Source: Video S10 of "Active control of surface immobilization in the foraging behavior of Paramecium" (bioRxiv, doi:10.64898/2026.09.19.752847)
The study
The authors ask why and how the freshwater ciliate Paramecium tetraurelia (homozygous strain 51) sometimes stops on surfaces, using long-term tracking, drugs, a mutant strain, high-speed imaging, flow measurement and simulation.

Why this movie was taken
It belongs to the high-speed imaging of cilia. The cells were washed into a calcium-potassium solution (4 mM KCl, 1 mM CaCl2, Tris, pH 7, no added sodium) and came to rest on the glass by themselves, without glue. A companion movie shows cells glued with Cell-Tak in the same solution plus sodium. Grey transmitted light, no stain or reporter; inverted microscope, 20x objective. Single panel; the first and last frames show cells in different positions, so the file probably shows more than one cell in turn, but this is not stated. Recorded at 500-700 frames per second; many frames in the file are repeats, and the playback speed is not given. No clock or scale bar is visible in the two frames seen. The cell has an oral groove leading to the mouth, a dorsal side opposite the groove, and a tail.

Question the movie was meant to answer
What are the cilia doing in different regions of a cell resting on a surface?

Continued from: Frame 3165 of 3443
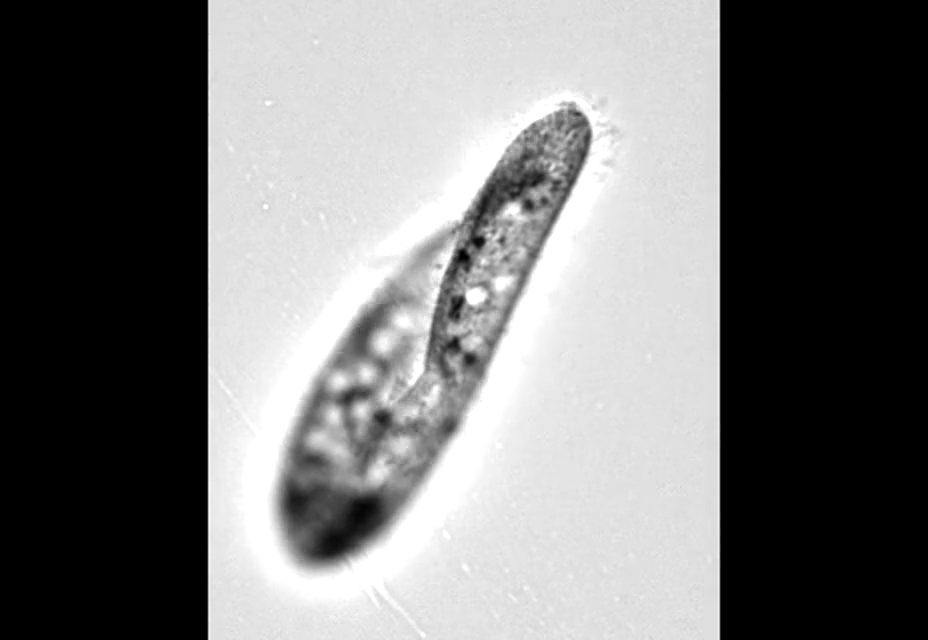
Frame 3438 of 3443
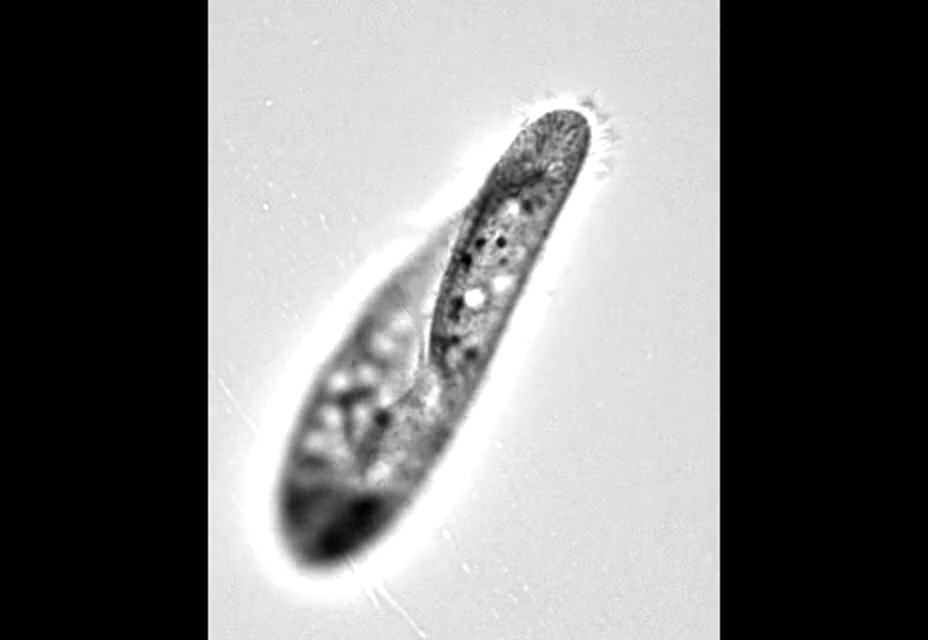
The fourth cell keeps beating its oral region and anterior tip while staying in place, so the regional split persists to the end of the movie. Where the groove fold meets the notch, a bright contour alternates between a straight line along the fold and an oblique line bending toward the tail; beating oral cilia fit this repeated switching, though movement of the cavity edge could contribute. At the tip, the dark bundle of cilia still sweeps around the end and re-forms about every 34 file frames. The tufts on the opposite flank change tilt and grouping only slightly and keep the same places, as stilled or weakly moving cilia would. Fine streaks over the anterior surface become clearer, probably cilia or cortical rows coming into focus as the tip shifts slightly.

Beside the groove, a granule next to the dark pair gradually sharpens and darkens with little sideways travel, probably because slow streaming carries it into focus. The bright mid-length body keeps its size, so it still shows no contractile vacuole cycle. The blurred tail leaves the posterior cilia unjudged, and contact with the glass remains an inference.

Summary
A Paramecium at rest keeps its oral cilia beating in rhythm while most other visible cilia are still, slow or irregular. Four cells appear in turn, each staying in place, so differences between them are not a sequence. In the first (frames 1-988), groove-side cilia beat from mid-cell to the anterior tip, and the buccal cavity beat separately; the probable anterior contractile vacuole filled without emptying. In the second (995-1856), the anterior tip and groove beat as one field while shoulder and hooked margin cilia held their places. In the third (1863-2724), groove and buccal cilia beat, the opposite flank quivered irregularly and the tail moved little. In the fourth (2731-3438), the tip, fold and notch beat while tufts on the opposite flank stayed put. Granules moved inside all four, consistent with cytoplasmic streaming. Known voltage and calcium control of beating could underlie the quieting, but neither was measured. Repeated frames and unknown playback speed prevent conversion to seconds.

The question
The movie answers well for the oral side. In every cell, rhythmic beating fills the groove region and reaches the anterior tip, repeating about every 17, 27, 31 and 33 file frames in cells one to four at the sampling used; true rates could be faster. Elsewhere cilia differ: tail cilia tilt slowly, flank cilia in the third cell swing without a common beat, and shoulder or flank cilia near the tip in the second and fourth nearly hold still. This matches older descriptions of resting Paramecium, with oral cilia beating strongly and others quiet or quivering (PMC8208649). The quiet tail need not be a resting response, since tail cilia are known to be immobile (PMC9946239). The posterior cilia of the second and fourth cells are blurred. In the companion movie of glued cells, some buccal cavities also beat rhythmically, but no steady rhythm filled the groove field; glue, sodium and sampling differ. Stroke, wave direction, feeding currents and which cilia grip the glass are not established.

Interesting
1. Groove and buccal cavity keep different repeats in the same cell: about 17 and 24 file frames in the first, 27 and 20 in the second, 31 and 21 in the third. I am fairly confident they are separately paced; in the fourth, overtones blur the distinction. Full-rate recordings with known frame times would give true frequencies, and voltage clamp would test whether both respond alike.

2. The second and fourth cells have sharp anterior ends and blurred tails, so they probably lie tilted. Their tips beat, so any hold by cilia would more likely involve the still shoulder, flank or hooked cilia. Tilt is likely, attachment site a guess; flow from the beating itself could also press a cell to the glass. Interference-reflection imaging would show contact, and flow measurement would test the alternative.

3. The first cell's probable contractile vacuole appears between small dark bodies within about 85 file frames, then widens slowly by roughly a quarter by frame 988. I am fairly confident of filling; emptying was not seen. Time-stamped recordings at several osmolarities would compare its cycle in resting and swimming cells.

